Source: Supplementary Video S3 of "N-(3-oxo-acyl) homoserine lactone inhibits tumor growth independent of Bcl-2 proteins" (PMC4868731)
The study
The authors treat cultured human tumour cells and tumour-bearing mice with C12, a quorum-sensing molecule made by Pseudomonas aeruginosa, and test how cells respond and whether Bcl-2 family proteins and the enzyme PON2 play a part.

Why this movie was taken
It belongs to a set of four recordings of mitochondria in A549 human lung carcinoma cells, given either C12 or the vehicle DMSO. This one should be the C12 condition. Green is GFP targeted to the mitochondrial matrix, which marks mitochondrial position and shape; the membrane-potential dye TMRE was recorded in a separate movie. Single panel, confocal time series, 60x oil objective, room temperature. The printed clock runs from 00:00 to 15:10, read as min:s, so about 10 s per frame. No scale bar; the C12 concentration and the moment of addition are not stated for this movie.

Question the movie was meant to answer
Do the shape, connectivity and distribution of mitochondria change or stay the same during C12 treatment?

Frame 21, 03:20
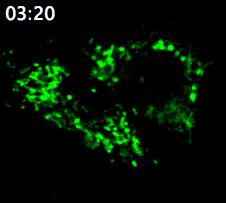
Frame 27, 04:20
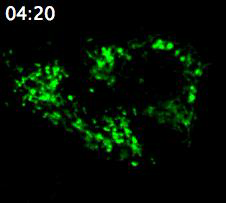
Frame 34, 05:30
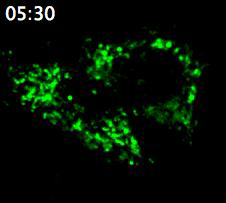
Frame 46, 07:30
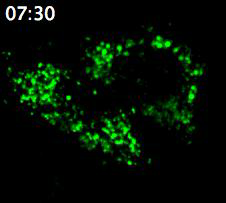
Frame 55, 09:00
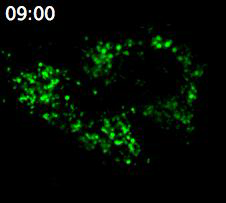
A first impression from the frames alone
Mitochondrial movement falls before the bulk of the membrane potential is lost. From the frames and my frame-by-frame notes, sliding and realignment of mitochondria drop to roughly half between about 06:00 and 07:10. The notes on the parallel TMRE movie place dye loss from about 07:20 in the cell around the second nucleus and mainly from 08:00 in the other. If this order holds, the motors stop for a reason that precedes full depolarisation. A calcium rise acting through Miro, an ATP fall or early loss of microtubule tracks are candidates (inference). A small early fall in potential could be hidden by the dye's non-linear response. The order matters because it would make depolarisation a later step rather than the trigger.

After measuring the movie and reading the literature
Mitochondria slow before most of their charge goes
In two tumour cells in one recording, mitochondria slowed to about a quarter and about half of their earlier movement within roughly two minutes of the marked addition of a bacterial molecule, before most of their electrical charge was lost, but smaller charge fluctuations had already begun by then.

What cannot be claimed comes first. There is one C12 field with two labelled cells, no second field, and no calcium, ATP or pH signal. A test run at the end also went against the strongest version: small, patchy TMRE fluctuations begin at frames 34 and 32 in cells B and A, just before movement falls at 36 and 39. So slowing does not precede every change in potential. It precedes the bulk loss.

Within that limit the first reader was right. I measured how fast the green mitochondrial pattern changes over 20 s. Around the second nucleus (B) movement falls to 0.27 of its start by frames 38-44. In the left cell (A) it declines as a ramp to 0.68 in that window and about 0.54 at frames 43-48 (a check values). Optical flow agrees. With one onset rule for all signals, the TMRE/GFP ratio falls later: frame 46 in B and 51 in A. Tiles agree in 22 of 24, with one tie, one reversal and one step before addition; 10 further tiles show no clear fall.

The vehicle field shows no slowing over the same frames (ratio 1.12, 2 of 34 tiles). Sliding windows along it reach 0.64, and 3 of 56 are at or below 0.68. A's first window is therefore not special on its own; its later level and B are. Brightness, blur, drift and the focus dip do not explain the fall.

Supplementary Figure S5A gives the missing time: C12 at 100 uM, or vehicle, from 5 min. Slowing starts about one to one and a half minutes later. The paper plots shape and TMRE only; I found no mention of movement or calcium.

The cause is untested. Early cell-wide disturbance fits best. Calcium through Miro is plausible because high-dose C12 can raise calcium within minutes and calcium arrests mitochondria. Acidification by PON2, an ATP fall, or early depolarisation of single mitochondria remain open. Dye flicker can also be dye redistribution. In A, rounding may add to the apparent slowing.

The nearest papers report C12-induced potential loss and fragmentation; in the passages I read none measured movement. What is new is a timing detail in two cells. Several fields with calcium and ATP sensors, calcium-insensitive Miro, and an uncoupler control would settle whether it matters.

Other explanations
1. Depolarisation of single mitochondria starts first or together and slows them (about 0.3). For: flicker onset B 34, A 32 against motion 36 and 39; A correlation falls at 36; TMRE answers slowly. Against: pixel loss only 2-7% until frame 40 while B motion is already down to about a quarter; TMRE/GFP ratio is at or above baseline in both cells at that time; flicker and pixel loss may partly be refocus.
2. Fall in ATP with potential held or raised (about 0.2). For: TMRE/GFP ratio up about 4-9% during slowing. Against: no ATP measured; the raw rise is partly shared with GFP.
3. Cytosolic acidification by PON2 cleavage of C12 (about 0.15). For: proposed upstream of calcium release. Against: no pH measured.
4. Loss of tracks, stiffening or rounding (about 0.1). For: anisotropy in A 0.50 to 0.44 over frames 37-45, so A's slowing may partly be shape. Against: little change in B at its arrest.
5. Focus, perfusion or light artefact (about 0.1). For: refocus near frame 34, one field only. Against: matched-brightness, blur and focus-dip tests; vehicle field.
An unlabelled third cell, seen only in TMRE, shows no slowing. That counts neither way, because the TMRE index also shows none in cell A.

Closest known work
Nearest opened: PMC4868731 (source), same cells, depolarisation and shape, no movement.
PMC7261938 (opened, passages): C12 fragments mitochondria and lowers potential in fibroblasts and gut cells; no motility measure in the passages found.
PMC4929476 (opened, passages): C12 and PON2; cites fibroblast depolarisation seen at 5 min and complete within 20 min, acidification and calcium release.
PMC3031552 (opened, passages): C12 raises calcium within minutes at high dose in airway cells.
PMC4810086 (opened, review): calcium arrests mitochondria through Miro; same kind of arrest, other trigger.
PMC6695387 (opened, keyword search, no match for motility or movement): C12 in lung epithelium, morphology and bioenergetics.
PMC3587568 (opened, passages): TMRM fluctuations in neurons can be dye moving between compartments; warns against reading all flicker as depolarisation.
PMC8282893 (listed, not opened).
What is left as new: timing of slowing against bulk potential loss after C12, in 2 cells.

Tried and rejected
Raw frame difference was not used alone because it scales with brightness. Blur, dimming, noise, drift, matched brightness and the focus dip do not explain the fall. The jump near frame 51 in DMSO is a transient seen in both channels; some low placebo ratios may come from it inflating the baseline (inference). The claim that slowing precedes any change in potential was tested and dropped. TMRE as motion readout was rejected because of flicker. The faint lower right region also slows (ratio 0.36) but was left out of B because its GFP is weak. Literature: ten open-access queries, and Miro originals known only through a review.

